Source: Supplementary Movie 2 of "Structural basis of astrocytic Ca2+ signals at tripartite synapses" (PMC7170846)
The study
The authors use super-resolution STED microscopy and confocal calcium imaging in living mouse brain slices to look at the fine processes of astrocytes, how they lie relative to synapses, and their calcium activity.

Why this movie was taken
It places astrocyte calcium signals on the shape of nearby neuronal structures. The sample is an organotypic hippocampal slice from a Thy1-YFP mouse, in which some neurons express YFP; astrocytes in stratum radiatum (CA1) were infected to express the calcium sensor GCaMP6s. Activity is spontaneous, with no drug described. Single panel: magenta is a STED image of a YFP-labelled dendrite with its spines; thin grey lines outline the GCaMP6s-expressing astrocyte. Both are fixed backdrops. Blue-to-green patches are the confocal calcium change, after smoothing and subtraction of an earlier image; no colour scale is given, but green probably means a larger change. Confocal imaging of this kind was at 2 Hz for 2.5 min. A clock in seconds is printed; usable frames run from 76 to 149 s. Scale bar 500 nm.

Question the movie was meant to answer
Where and when do spontaneous calcium signals appear in the astrocyte, how far does each extend, and how do they lie relative to the dendrite and its spines?

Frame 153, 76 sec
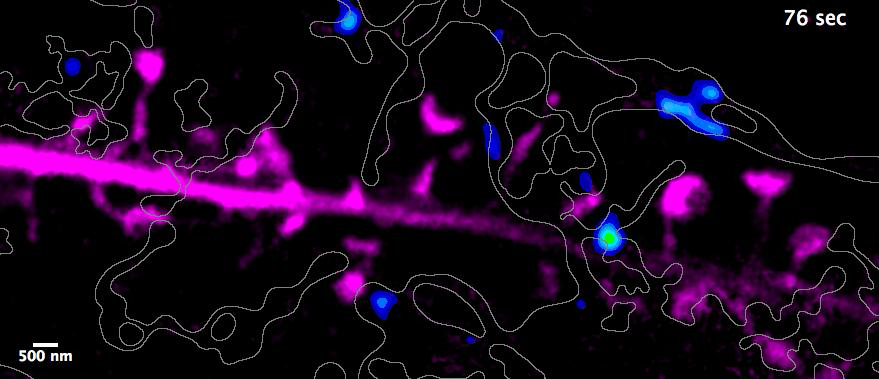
The scene is a tripartite synapse neighbourhood in CA1. A YFP-filled dendrite, probably from a pyramidal cell, carries spines that receive excitatory input, and a GCaMP6s-expressing astrocyte threads fine, branching and looping processes between them. The presynaptic boutons are unlabelled. In other work, astrocyte processes take up glutamate and potassium and raise calcium locally, through release from internal stores or entry across the plasma membrane. The experiment asks whether such spontaneous rises stay within small compartments, and which spines those compartments adjoin.

At this moment the astrocyte is active at several separate sites while most of its outlined territory shows no detectable rise. The strongest signal, about half a micrometre wide, sits where thin processes meet beside the dendrite, at the base of a finger that reaches toward a large, cup-shaped spine head; the finger itself is silent. A weaker, branched rise spans roughly 1.5 µm of a thicker process farther from the dendrite, with two or more local maxima, perhaps neighbouring sources that have merged. Fainter spots elsewhere may be small events or noise. Many spines have no signal beside them, so proximity alone does not predict activity. Signal edges crossing the astrocyte outline probably reflect confocal blur and smoothing.

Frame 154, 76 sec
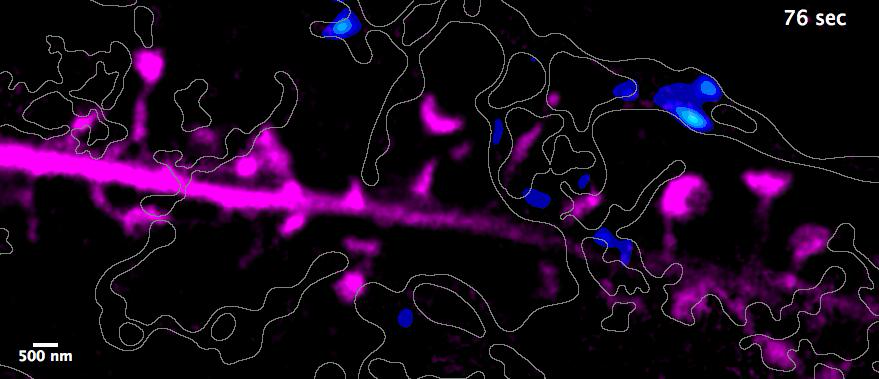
Less than a second later, the astrocyte's strongest calcium rise has lost its sharp peak. At the process junction beside the dendrite, the compact peak drops to a low displayed level and becomes a faint patch that extends a little way into an adjoining branch. The finger toward the cup-shaped spine stays silent, so no spread into it is detectable. The paper's companion confocal movie of the same recording still shows about two thirds of the peak fluorescence here, so the rise is weakening rather than over. Calcium may be diluted into connected processes, buffered and pumped out, but noise probably inflated the peak and made the fall look abrupt; because an earlier image is subtracted, a sustained rise could also fade from view.

The thicker process stays active over a similar span, but one maximum has weakened while another, roughly half a micrometre away, has strengthened and the third persists. These unequal changes favour separate neighbouring sources over one uniform rise, although diffusion between them is possible. The small signal in the distant process also persists, while the new faint spots are within flicker.

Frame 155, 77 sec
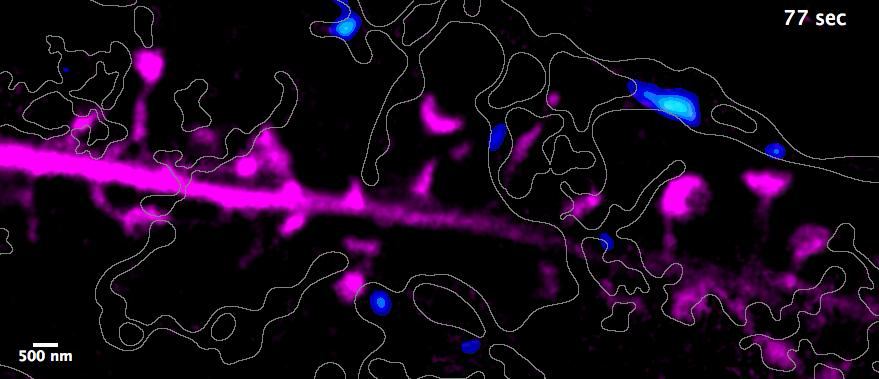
The thicker astrocyte process now holds one continuous calcium rise instead of several maxima. Its far-side maximum has gone, and a broader peak of similar or slightly greater strength lies about half a micrometre from the previous strongest point, between the earlier sites. A weaker tail reaches the formerly separate patch, giving a span of about 1.5 µm. Diffusion could merge neighbouring releases over this distance within half a second, helped by continuing release or entry. But the new peak's central position weakens my earlier preference for separate sources: one noisy, shared domain fits about as well.

The process junction beside the dendrite keeps only a small, faint remnant, consistent with its rise ending, and the finger toward the cup-shaped spine remains silent. The small signal in the distant process persists again, which makes random noise less likely there. The strongest rise thus stays local, more than a micrometre from the nearest large labelled spine head. Other faint spots remain within flicker.

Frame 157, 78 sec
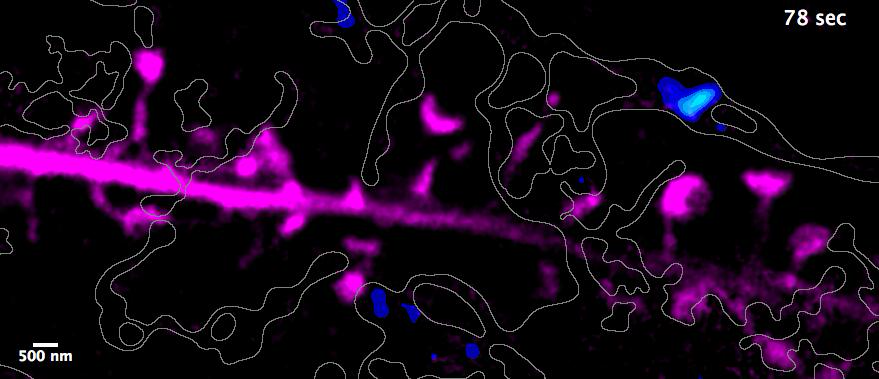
The astrocyte keeps its thicker process active while calcium elsewhere falls back toward the lowest displayed level. Within that process, the strongest point moves about 0.4 µm in two similar steps over roughly a second, toward the small opening in the process. The tail on the other side first thins, leaving a faint, nearly separate lobe, and then that end drops out, so the active span shrinks to about 1.2 µm. Diffusion from one source would broaden and flatten a rise rather than displace its peak. The shift therefore fits release or entry weakening at one end while continuing near the new peak, although noise moving the maximum within one shared domain remains possible.

The last trace at the junction beside the dendrite persists briefly and then disappears, with the finger still silent throughout. The small rise below the dendrite, a few hundred nanometres from a labelled spine head, lasts half a second longer and then dims. Such proximity would allow synaptic influence but does not show it, because neither bouton nor spine activity is reported here.

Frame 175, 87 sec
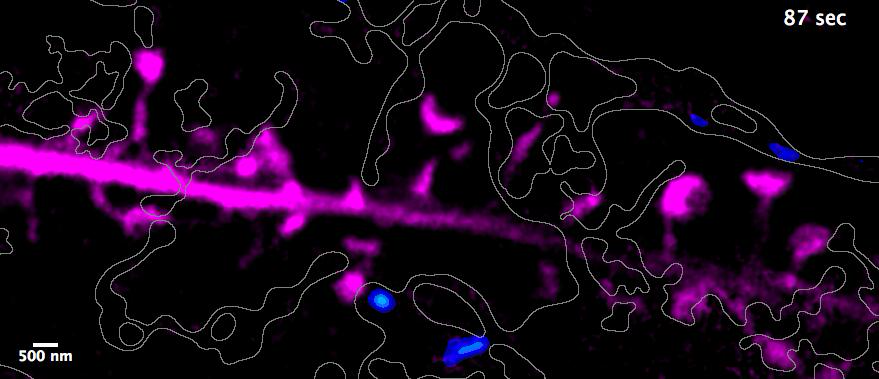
The astrocyte's activity has switched sites: the thicker process has let its rise run down, while two compartments below the dendrite are now the strongest. In the thicker process, the bright peak falls to small faint patches within about a second, and weak residues keep flickering there through 87 s without rebuilding a peak. Release or entry has probably dropped sharply, with the remaining calcium cleared or diluted over several seconds. A small, weak rise in the branching process at the opposite field edge persists through most of this stretch, so that branch is active too.

Below the dendrite, the spot beside the labelled spine head was not finished when it dimmed earlier. It brightens briefly at 79 s, weakens and recovers until 82 s, drops out for moments at 82 and 84 s, returns by 85 s and is stronger at 87 s. The site nearly 2 µm away, between two openings in the process, brightens alongside it and spreads to almost 1 µm. Their return to the same places favours fixed hot spots over noise; the authors found most such local signals in nodes, the small swellings of the process meshwork [PMC8216559]. No signal bridges them, so their similar timing could reflect shared input or chance. The new faint patch near a flat-topped spine is too weak to call an event yet.

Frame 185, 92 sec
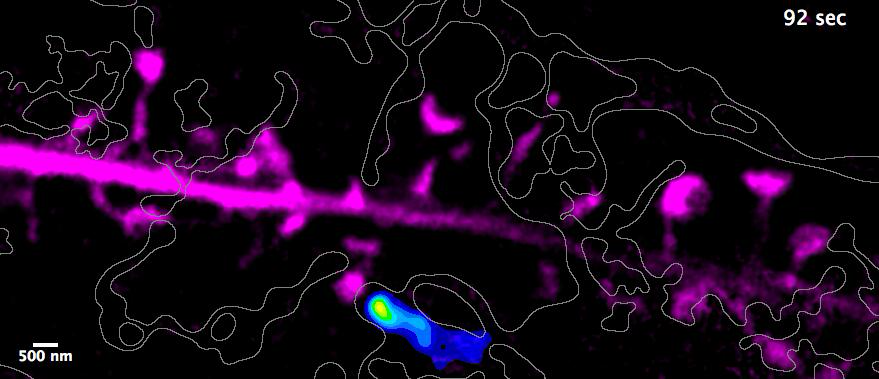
The astrocyte now joins its two hot spots below the dendrite into one calcium event, with its strongest point at the node beside the labelled spine head. Until 90 s the two sites fluctuate separately, each reaching moderate levels, with a faint spot flickering between them. At 91 s a weak bridge connects them, and within half a second the intermediate spot matches the node. Half a second later the node jumps several displayed levels, and signal grades down along the process for about 2.6 µm.

The domain as a whole has been climbing for several seconds, as expected if release or entry is increasing along it, perhaps through calcium-induced release from IP3-sensitive stores. The node's final jump rests on a single image, so noise may exaggerate its abruptness. Diffusion could carry calcium across the bridge this quickly, but the intermediate spot brightens before the jump, which suggests it can act as a source of its own and is more than a passage. The far site sits at the lowest displayed levels as the node peaks. The bridge makes calcium exchange a third explanation for their earlier shared timing. Spine proximity still does not reveal a synaptic trigger.

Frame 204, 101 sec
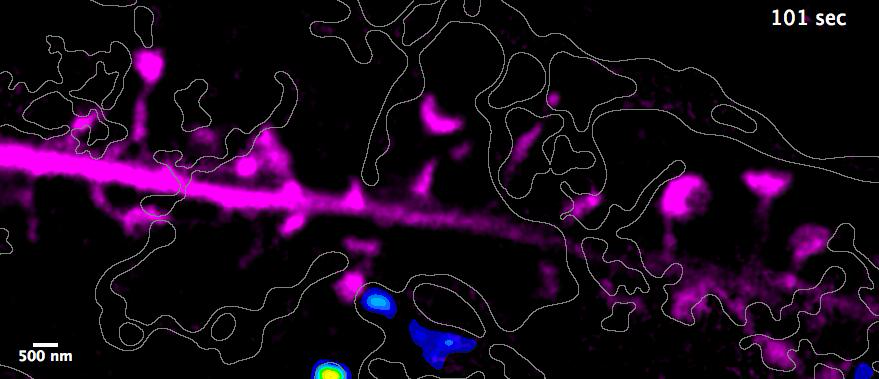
The astrocyte keeps its two hot spots below the dendrite strongly active in turn, then lets both subside to a simmer. Within about a second of 92 s, the node beside the spine head falls and the far site, nearly 2 µm away, brightens, becoming the stronger of the two at 93 s though not reaching the node's earlier peak. Half a second later the node leads again, and the two go on exchanging the lead until 96 s. Passive diffusion from the node would not put a peak beyond the gap that separates them at 93 s, so the far site may release or admit its own calcium. But swings this fast and irregular are close to what noise would produce in one raised domain, and neither site reliably leads, so the order does not show that the node triggers the far site.

The slower change is clearer: activity along the whole stretch was highest near 91 s and declines over the following ten seconds, consistent with release or entry tapering off. Near 98 s and again at 100 s the intermediate spot is briefly the strongest, which fits a source of its own or noise within a shared domain.

By 101 s a small astrocyte profile at the lower field edge lights up strongly, undetected a second earlier. No signal links it to the node, about 1.7 µm away, so it looks like an independent event; the edge hides its full extent and any connection outside view.

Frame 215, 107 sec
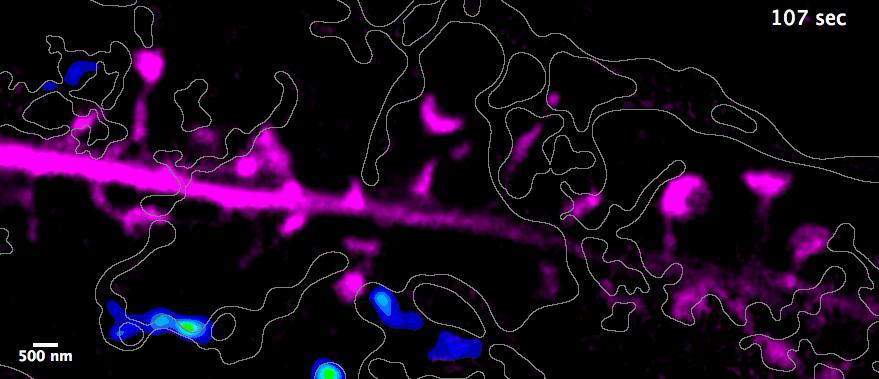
The astrocyte now recruits sites in processes that had been quiet while its established hot spots keep simmering. Among the thin looping processes on the opposite side of the dendrite, a compact rise about 0.7 µm across appears by 104 s, reaches a high displayed level near 105 s and has faded to a weak patch by 107 s. A weaker companion about 0.8 µm away, close to another spine head, comes and goes with it, perhaps through diffusion or shared input.

By 107 s, a nearly 2 µm stretch of a thinner process below the dendrite lights up with two maxima, its strongest between two small openings. Such rapid onset suggests near-simultaneous release or entry at neighbouring nodes, or one fast-spreading release.

The node beside the spine head and the far site keep trading strength, intermittently bridged through the intermediate spot. The field-edge site stays active for six seconds, pulsing several times. Its pulses keep no fixed relation to the node, sometimes strengthening with it and sometimes against it, and no signal links the two, so they probably run independently. Repeated or prolonged release or entry probably sustains both.

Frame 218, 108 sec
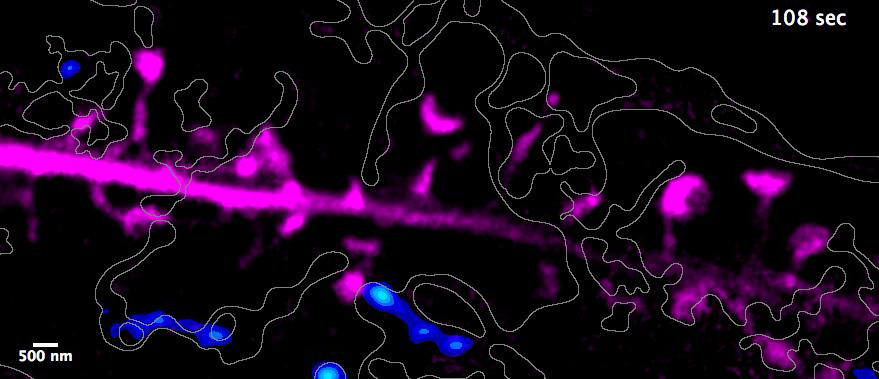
The astrocyte's newest event is already flattening, while its older hot spots keep producing calcium. In the thinner process below the dendrite, the strong peak between the two openings collapses within about half a second. Weak signal then stretches along roughly 2.4 µm, with a small maximum at the far opening. A brief release or entry followed by dilution along the process and clearance would explain this, although weak release at other nodes may contribute.

The field-edge site surges half a second after the previous frame, then falls steeply, so pulses ride on its prolonged activity. As it falls, the node beside the spine head strengthens and its bridge to the far site re-forms, again with no visible link to the edge site.

Across the dendrite, the compact site strengthens again for about a second before fading, so its release or entry was not over. Its companion does not clearly return, so the two are not tightly coupled.

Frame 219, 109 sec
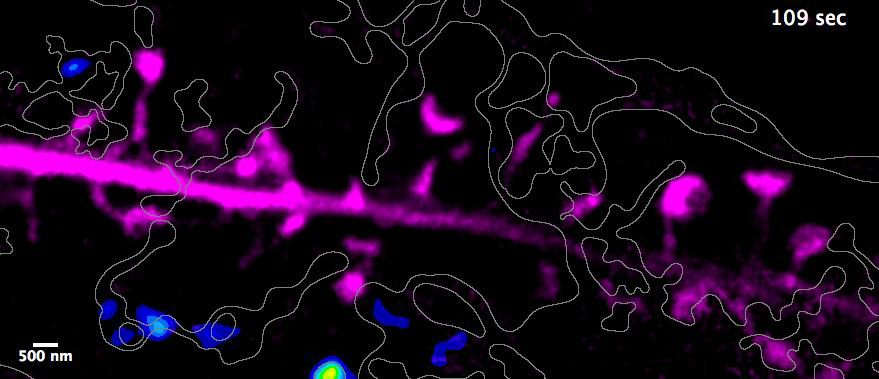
The astrocyte's field-edge site fires its strong pulse again as the node beside the spine head shuts down. In about half a second the edge signal climbs several displayed levels, while the node falls to a faint remnant lying slightly away from the spine head. The bridge breaks, and only weak patches remain near the far site. Because no signal crosses the gap between node and edge, the edge pulse probably reflects its own renewed release or entry. The opposite timing here is probably coincidence: over the preceding seconds the two have also strengthened together.

In the thinner process, the spot between the two openings strengthens again while the maximum at the far opening fades, and the continuous stretch breaks into separate patches. Dilution alone would not rebuild a peak, so my earlier reading of a flattening event was incomplete: local sources probably remain active there, although changes this small can also come from noise. The compact site across the dendrite stays weak, within flicker.

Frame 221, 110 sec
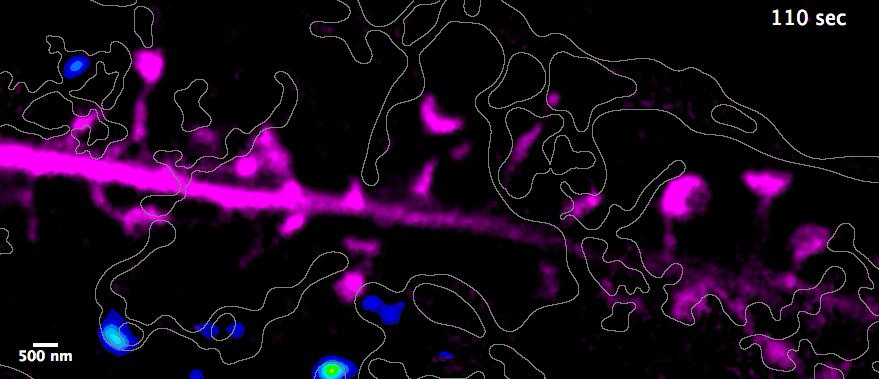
The astrocyte keeps the thinner process below the dendrite active while the strongest point shifts along it. Within half a second, the separate patches fuse into a continuous rise about 2.6 µm long, with maxima between the two openings and at the bend, where the process turns toward the dendrite. Half a second later the first maximum is gone, while the bend, less than 1 µm away, is stronger than either had been. Diffusion could have filled the gap, but cannot build a higher peak at one end, so the bend may have released or admitted its own calcium. Weak signal already lay there, though, and changes this fast in dim signal are close to noise, so a single active domain with a wandering peak fits about as well. No rise is detectable in the shaft leading up toward the dendritic spine.

The field-edge site stays strong and eases only slightly, while the node beside the spine head remains at a faint remnant. Across the dendrite, the compact site drops out and returns in the same place, which favours a recurring weak source, though it remains close to flicker.

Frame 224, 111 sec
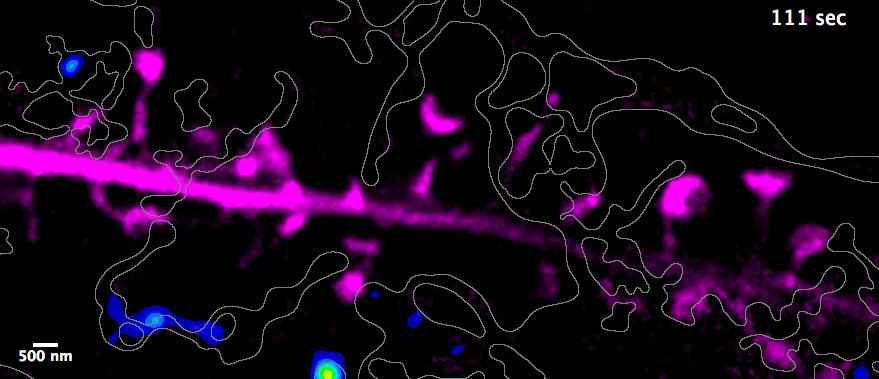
The astrocyte's thinner process keeps changing where its calcium is highest. Within half a second the bend falls to a faint patch while the site between the two openings, about 0.9 µm away, regains a peak. Half a second later both hold weak maxima, and by 111 s the bend has faded and low signal runs continuously for over 2 µm, from just above the bend to the far opening. Two weak sources sharing calcium by diffusion would fit, but GCaMP6s rarely falls this fast, so noise may be shifting the peak within one active domain. The shaft toward the dendritic spine stays quiet beyond its base.

The field-edge site dips, then climbs to a higher peak, showing renewed pulses. The node beside the spine head brightens slightly and then fades to scraps, so its long activity is nearly over while the edge site continues. Across the dendrite, the compact site persists throughout, strengthening the case for a real, weak source.

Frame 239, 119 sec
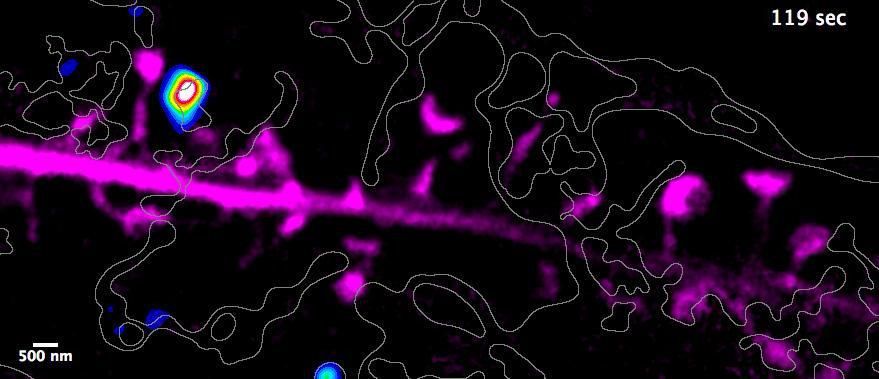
The astrocyte now produces its strongest rise so far in a small process that had been quiet, just as the thinner process below the dendrite falls silent. Within about a second, a compact profile beside the long-necked spine goes from undetectable to the highest displayed level, starting as a spot about 0.6 µm wide. The rise then spans roughly 0.9 by 1.4 µm and its edge reaches the spine head, although blur may widen it. This speed fits a burst of release or entry. The profile looks isolated in the outline, but the companion STED Z-stack shows it continuing through several planes, so its connection to the cell probably lies out of plane, where calcium could also have come from. Glutamate from that synapse is a possible trigger, but synaptic activity is not reported.

In the thinner process, the bend and its neighbour alternate and then rise together by 115 s across nearly 3 µm, before fading by 118 s; faint specks return afterward. Weak signal returns near the node at 115 s while the field-edge site stays active, so the two can be active together. The compact site across the dendrite keeps recurring throughout, a sustained source rather than a single transient.

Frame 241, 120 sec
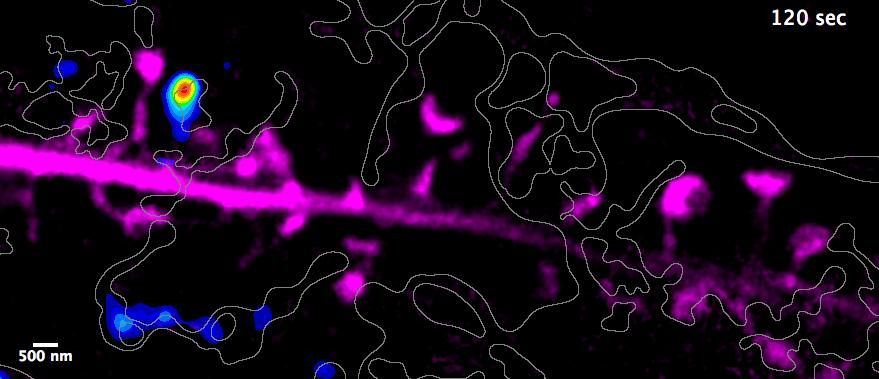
The astrocyte is clearing its strongest calcium rise while its thinner process below the dendrite starts up again. Beside the long-necked spine, the peak falls by a few displayed levels over about a second and stays in place, as expected once a burst of release or entry ends and calcium is pumped out, buffered and diluted. This steadier decline suits GCaMP6s kinetics better than the abrupt drops seen in weaker events. A faint tail lengthens by about 0.2 µm toward the dendrite, possibly diffusion, but no continuous signal leads away.

In the thinner process, the bend lights first. Half a second later, weak signal runs for over 2 µm, with maxima at the bend and between the two openings. These recurring positions support persistent local sources, perhaps recruited by calcium spreading from the bend. The shaft toward the dendrite stays quiet, so nothing visible links this restart to the large event nearly 5 µm away. The field-edge site meanwhile fades to the lowest displayed level.

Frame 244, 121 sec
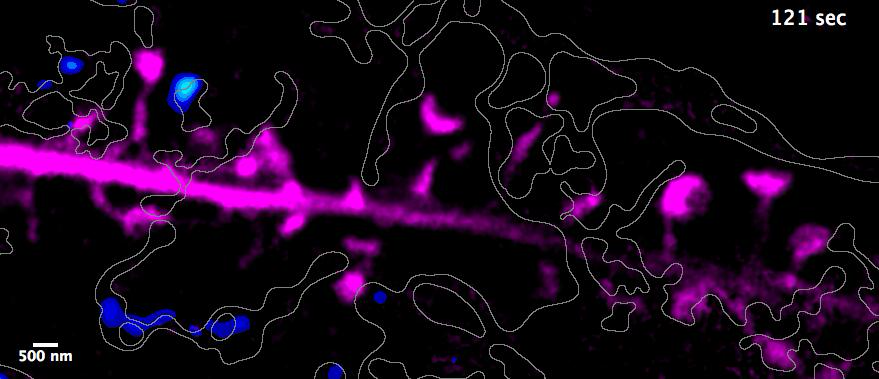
The astrocyte brings down its large calcium rise beside the long-necked spine without recruiting the surrounding processes. Over about a second and a half the peak steps down from near the top displayed level to a low one and stays in place. The tail toward the dendrite thins and is lost first, so the spread I suggested earlier went no further. The footprint shrinks from about 1.3 to 0.9 µm long, which fits calcium being pumped out and buffered with less new release or entry, although any decaying rise shrinks as its edges drop below the display threshold. Signal still marks the compartment, so the rise has not ended.

The thinner process's restart stays weak. Both maxima vanish within half a second, leaving low signal from the bend toward the first opening, and a faint patch returns at the far opening by 121 s. Signal touches only the shaft's base, so the bend still does not drive calcium toward the dendrite. The compact site among the looping processes beyond the long-necked spine keeps its weak signal and brightens slightly, again close to flicker.

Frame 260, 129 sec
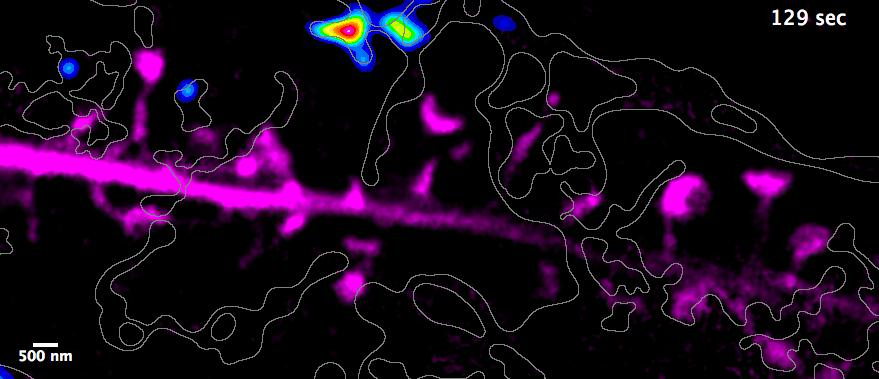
The astrocyte reignites the compartment beside the long-necked spine, then starts a separate large event several micrometres away. By 122 s the compartment is back at a high displayed level in the same spot, about 1.2 µm long, which clearance alone cannot do, so release or entry must have resumed. It stays high with partial dips until about 126 s, holds a middle level until 128 s and is a small remnant by 129 s. A plateau this long suggests release or entry continued for several seconds before stopping. A faint patch where the astrocyte crosses the dendrite comes and goes over much the same period, but no signal bridges the two.

Meanwhile the thinner process falls silent by 128 s. A branching process at the field edge, which carried a weak rise at 76-87 s and then went quiet, now lights in sequence. Just before 129 s, signal appears in one arm and runs out of view; half a second later the event spans over 2 µm, with this arm brighter and a second branch, about 1 µm away, at the top displayed level. Only weak signal joins the two maxima. The order fits calcium or IP3 arriving along the arm, perhaps from outside the view, with further release in the second branch, though one image interval cannot exclude near-simultaneous release. No visible path links this to the fading site, so they were probably independent.

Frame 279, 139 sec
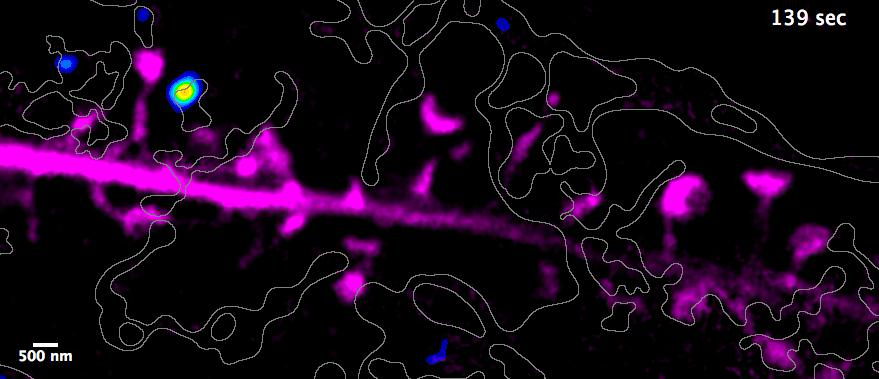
The astrocyte fires the compartment beside the long-necked spine for a third time, after shutting down the branching process at the field edge. That process loses its first-lit arm within half a second, while the brighter branch drops from the top displayed level to a faint streak by 131 s and is undetectable by 134 s. Without the plateau seen beside the spine, this looks like one burst followed by clearance and dilution.

The spine-side compartment dwindles to specks and then to nothing by 134 s, shows only a speck at 137 s, and by 139 s has jumped within half a second to a fairly high level, below its two earlier peaks, about 0.7 µm across. Recurrence after silence supports a local hot spot whose release or entry machinery recovers.

The process touching the same spine's head from the other side flickers weakly from about 131 s, is brightest at 137 s, and dims as the compartment fires. No signal bridges the roughly 1.8 µm between them; shared synaptic input is possible, as is coincidence.

Two other sites act alone. Near the old far site below the dendrite, a compact rise about 0.8 µm long peaks at 133 s and fades over the next two or three seconds. A profile cut off by the corner of the field pulses to a middle level at 134 s, half a second long.

